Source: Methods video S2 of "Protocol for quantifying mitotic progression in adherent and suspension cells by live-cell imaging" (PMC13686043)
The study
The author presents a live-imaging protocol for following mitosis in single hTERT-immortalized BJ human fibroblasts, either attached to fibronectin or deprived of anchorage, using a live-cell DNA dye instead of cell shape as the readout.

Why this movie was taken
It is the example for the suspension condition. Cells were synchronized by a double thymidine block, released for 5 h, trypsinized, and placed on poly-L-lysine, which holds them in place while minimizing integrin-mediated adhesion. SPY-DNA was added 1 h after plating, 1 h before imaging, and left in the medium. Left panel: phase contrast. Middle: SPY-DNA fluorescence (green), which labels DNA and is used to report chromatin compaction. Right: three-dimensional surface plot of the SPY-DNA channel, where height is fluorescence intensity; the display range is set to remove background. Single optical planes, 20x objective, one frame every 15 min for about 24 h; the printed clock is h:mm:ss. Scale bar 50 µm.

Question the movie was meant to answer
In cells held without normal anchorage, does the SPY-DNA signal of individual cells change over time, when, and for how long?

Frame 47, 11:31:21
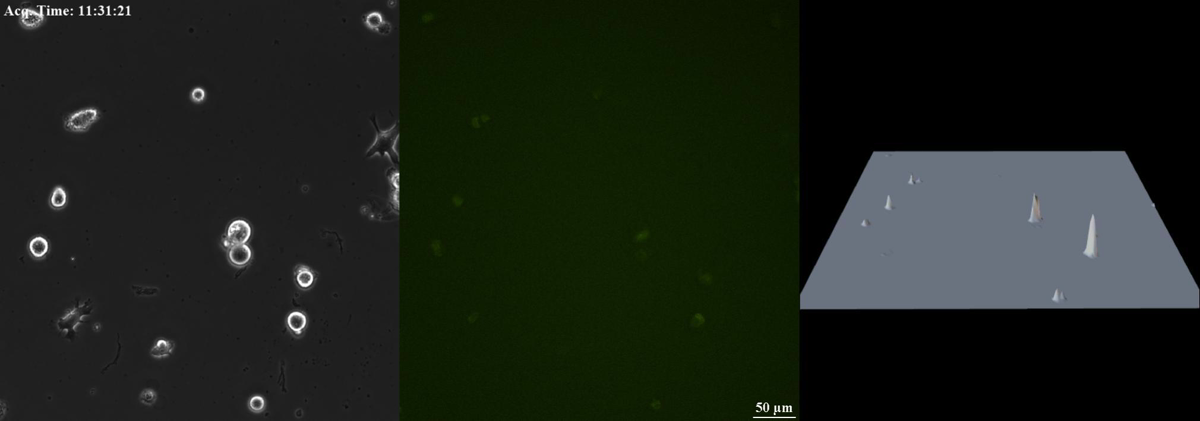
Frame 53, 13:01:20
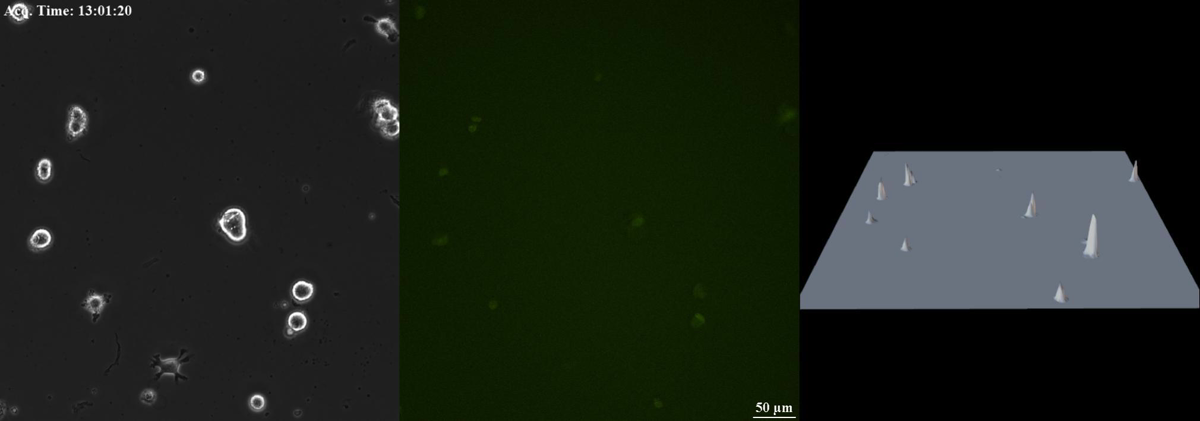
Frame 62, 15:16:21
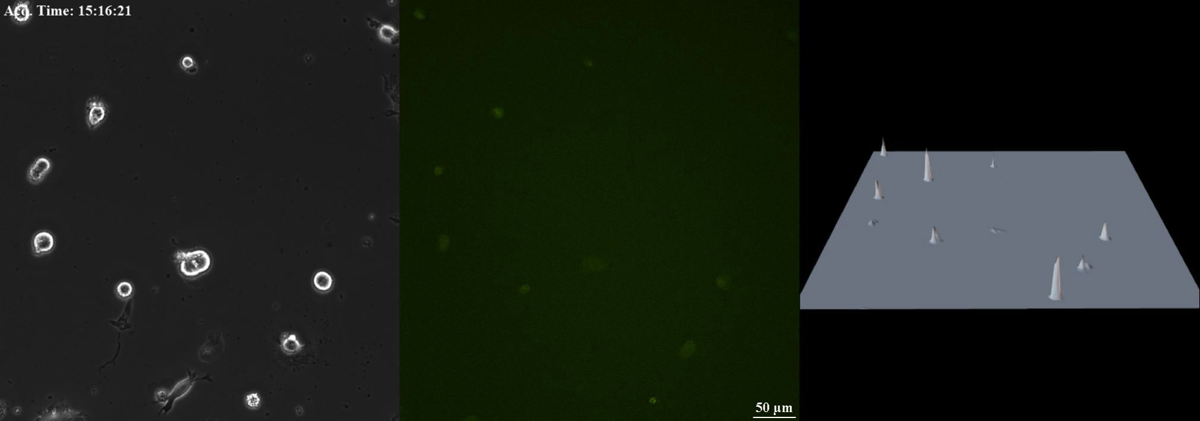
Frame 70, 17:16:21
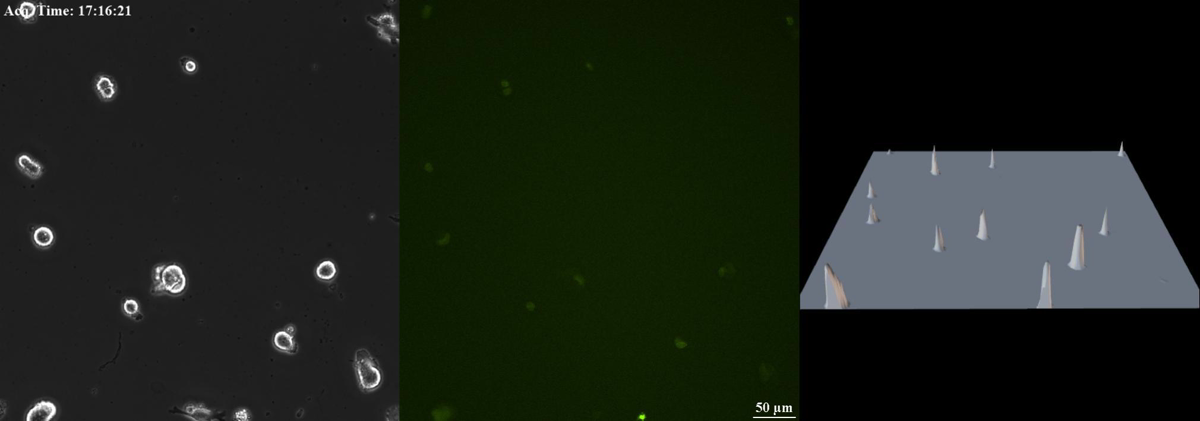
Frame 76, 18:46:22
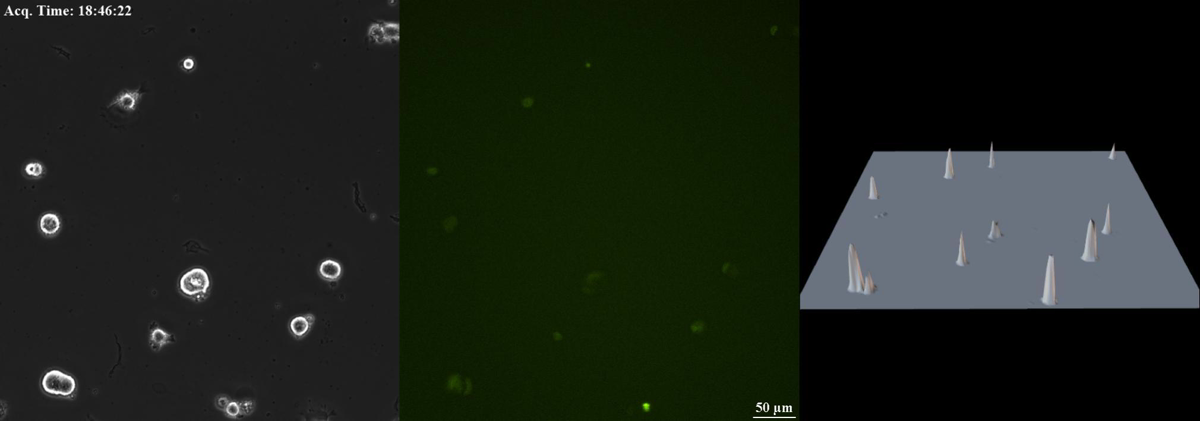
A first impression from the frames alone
A cell that shrinks for hours like a dying cell, with a narrow DNA peak, then spreads again. SEEN: this cell stays in nearly the same place. Its phase-bright sphere becomes visibly smaller between about 11:30 and 20:31, while a narrow, tall SPY-DNA spike appears at its position (clear at 16:16-20:31). By 21:46 it has paled and flattened, the spike has dropped, and it stays spread at 22:31 and 24:01. The notes recorded only the final flattening, not the long shrinkage. ESTABLISHED: shrinkage with compact chromatin is typical of apoptosis, and some cell types recover from early apoptosis (anastasis). INFERENCE: this may be reversible shrinkage, by recovery from an anoikis-like state or a large volume loss and regain. If so, a bright, compact nucleus would not prove death or mitosis. Changed focal height could also make the phase ring look smaller, and the size change was judged on small tiles.

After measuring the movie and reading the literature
A slowly spreading cell looks briefly like death
One rounded fibroblast that seemed to shrink like a dying cell was pushing out small protrusions for hours while its overall outline stayed the same, then flattened; its temporary narrow DNA peak was not followed by division or break-up within the movie, and why the DNA spot narrowed is not settled.

The first reader saw a small sphere shrink for hours, gain a narrow DNA spike and flatten, and suggested recovery from a death-like state. No death marker, volume marker or z-stack exists, so that cause cannot be tested directly. What can be tested is the shrinkage, and it belongs to the bright centre only.

The cell can be followed without replacement. Its bright core falls from about 16 to 12-13 µm, mostly between 13:30 and 16:00. Its outer outline, halo included, stays at 23-25 µm and later grows to 34 µm. In 15 other round cells the outline follows core size; this cell's outline ends 2-5 µm larger than a round cell with that core should have, about 1-2.4 standard deviations and by extrapolation. Dark protrusions appear at 14:16 and keep changing side until it flattens. This fits a rounded fibroblast making repeated weak attempts to attach.

One other cell, T12, passes through the same stage within an hour before spreading, with no narrow DNA spike. A second candidate, T13, has protrusions, but its core does not shrink when measured properly. Round controls also lose 3-10% in diameter, so a small general focus or ageing effect is present.

The movie's one clear death looks different: that cell turns granular and its DNA peak rises from 23 to 200, to saturation. The target does not fragment, and its integrated DNA signal about doubles gradually. Mitosis also fits poorly: mitotic cells in the adherent movie are far larger with wider DNA, and this cell protrudes throughout and does not divide.

The DNA spike is real but unexplained. It rises about fourfold and narrows from 8 to 5 µm, then widens to 11 µm, with integrated signal retained. Only this cell, of nine with a measurable peak, narrows so far, although a round cell also narrows moderately. Late widening fits known nuclear flattening during spreading. The earlier narrowing could be compaction or a nucleus coming nearer the fixed focal plane. Real volume loss is not excluded either.

The paper counts each peak that rises and falls as a mitosis and reports longer peaks on poly-L-lysine; it also warns that long incubation there promotes attachment. Its text does not describe this cell, and Figure 4 could not be opened. By the peak rule alone this cell could be scored as prolonged mitosis, though it might be excluded as irregular; whether it was counted is unknown.

Ordinary slow spreading is the most likely account. Recovery from anoikis has no positive evidence. Z-stacks with nuclear-volume and caspase markers would settle the rest.

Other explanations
Percentages are for the leading cause; some could act together.
1. Reversible volume loss with real chromatin compaction, without death (about 15%). For: core area and DNA width fall together (rho 0.77, frames 47-86); minimum DNA area of about 16 px is like the dying nucleus (14-23 px) and unique among 9 cells (next smallest 39 px). Against: outline constant; published loss in spreading cells is about 10-15% and smaller in slow spreaders; defocus narrows a spot with the same conserved integrated signal.
2. Focus or height change alone (about 7%). For: T18, which stays round, also narrows, 78 -> 43 px, and the ring edge sharpens. Against: protrusions and spreading are not optical; no other cell approaches 16 px. The nearby speck has constant contrast (-16.0 to -16.5) but may be optical dust.
3. Reversal of apoptosis/anoikis (about 5%). For: smaller core, compact DNA, survival to the end of the movie. Against: 1 clear death in this movie differs: the cell at about (253,405) becomes granular at frame 62 and its DNA peak rises from about 23 to about 200 within 2 h, saturated, integrated about 7-fold (link across frames 62-63 is a 20-px jump). The target stays unfragmented and its integrated signal about doubles. Review passages give 10-15 min for apoptotic shrinkage after caspase activation. A milder, slower reversal cannot be excluded without markers.
4. Mitosis, prolonged mitosis or slippage (about 4%). For: by the peak rule it could be scored as one. Against: no division; protrusions during the peak; 8 round mitotic-like tracks in the adherent movie are much larger (core area 390-602 px against about 85) with wider DNA (36-88 px). No tubulin or envelope marker.
5. Replacement or membrane rupture (about 1%). Against: continuous track, organised arms and retained DNA signal at the end.

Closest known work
Nearest: PMC9090331 (opened by passages): volume and spreading measured together in single cells, including 3T3; rounded cells lose about 10-15% of volume on spreading, less when slow. Same: a round cell that spreads. Different: tens of minutes, fluorescence-exclusion volume, no DNA spike.
PMC9030014 (opened by passages): same lab, BJ cells, PLL and SPY-DNA peaks; longer G2 and early mitosis on PLL. Passages read do not discuss spreading cells or peaks without mitosis.
PMC8730821 (opened by passages): nuclei round in round fibroblasts and flatten at constant volume during spreading; accounts for the late widening, not the earlier narrowing.
PMC6170572 (opened by passages): anastasis, with reversible shrinkage and nuclear condensation; needs a death stimulus and removal, and caspase evidence, all absent here.
PMC5655817, PMC5310529, PMC12527910: search results only.
Left as new: one cell whose DNA spot narrows for hours and widens again during hesitant spreading, without division; cause untested.

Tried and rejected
Field drift (none). Replacement by a neighbour (continuous track). Steady rotation of the dark lobes (angles irregular). My earlier claim that T13 repeats the core shrinkage: withdrawn, because its falling area came from broken rings. T0 (too few usable frames) and T9 (cut off by the frame edge) could not be tested for outline. My earlier claim that round cells keep their size: narrowed, since T18 loses 10%, T14 5% and T20 3%; T16 and T17 fall more (38.5 -> 32.0 and 27.0 -> 23.4 um) but are merged or irregular objects, while T21 grows (21.1 -> 23.1). Speck at (255,404) lies under a cell and is useless for focus. Footprint at frame 94 merges with another cell. Bright objects at the adherent movie's edge were ignored. Searches on rotating lamellipodia and recovery from anoikis gave no closer match.

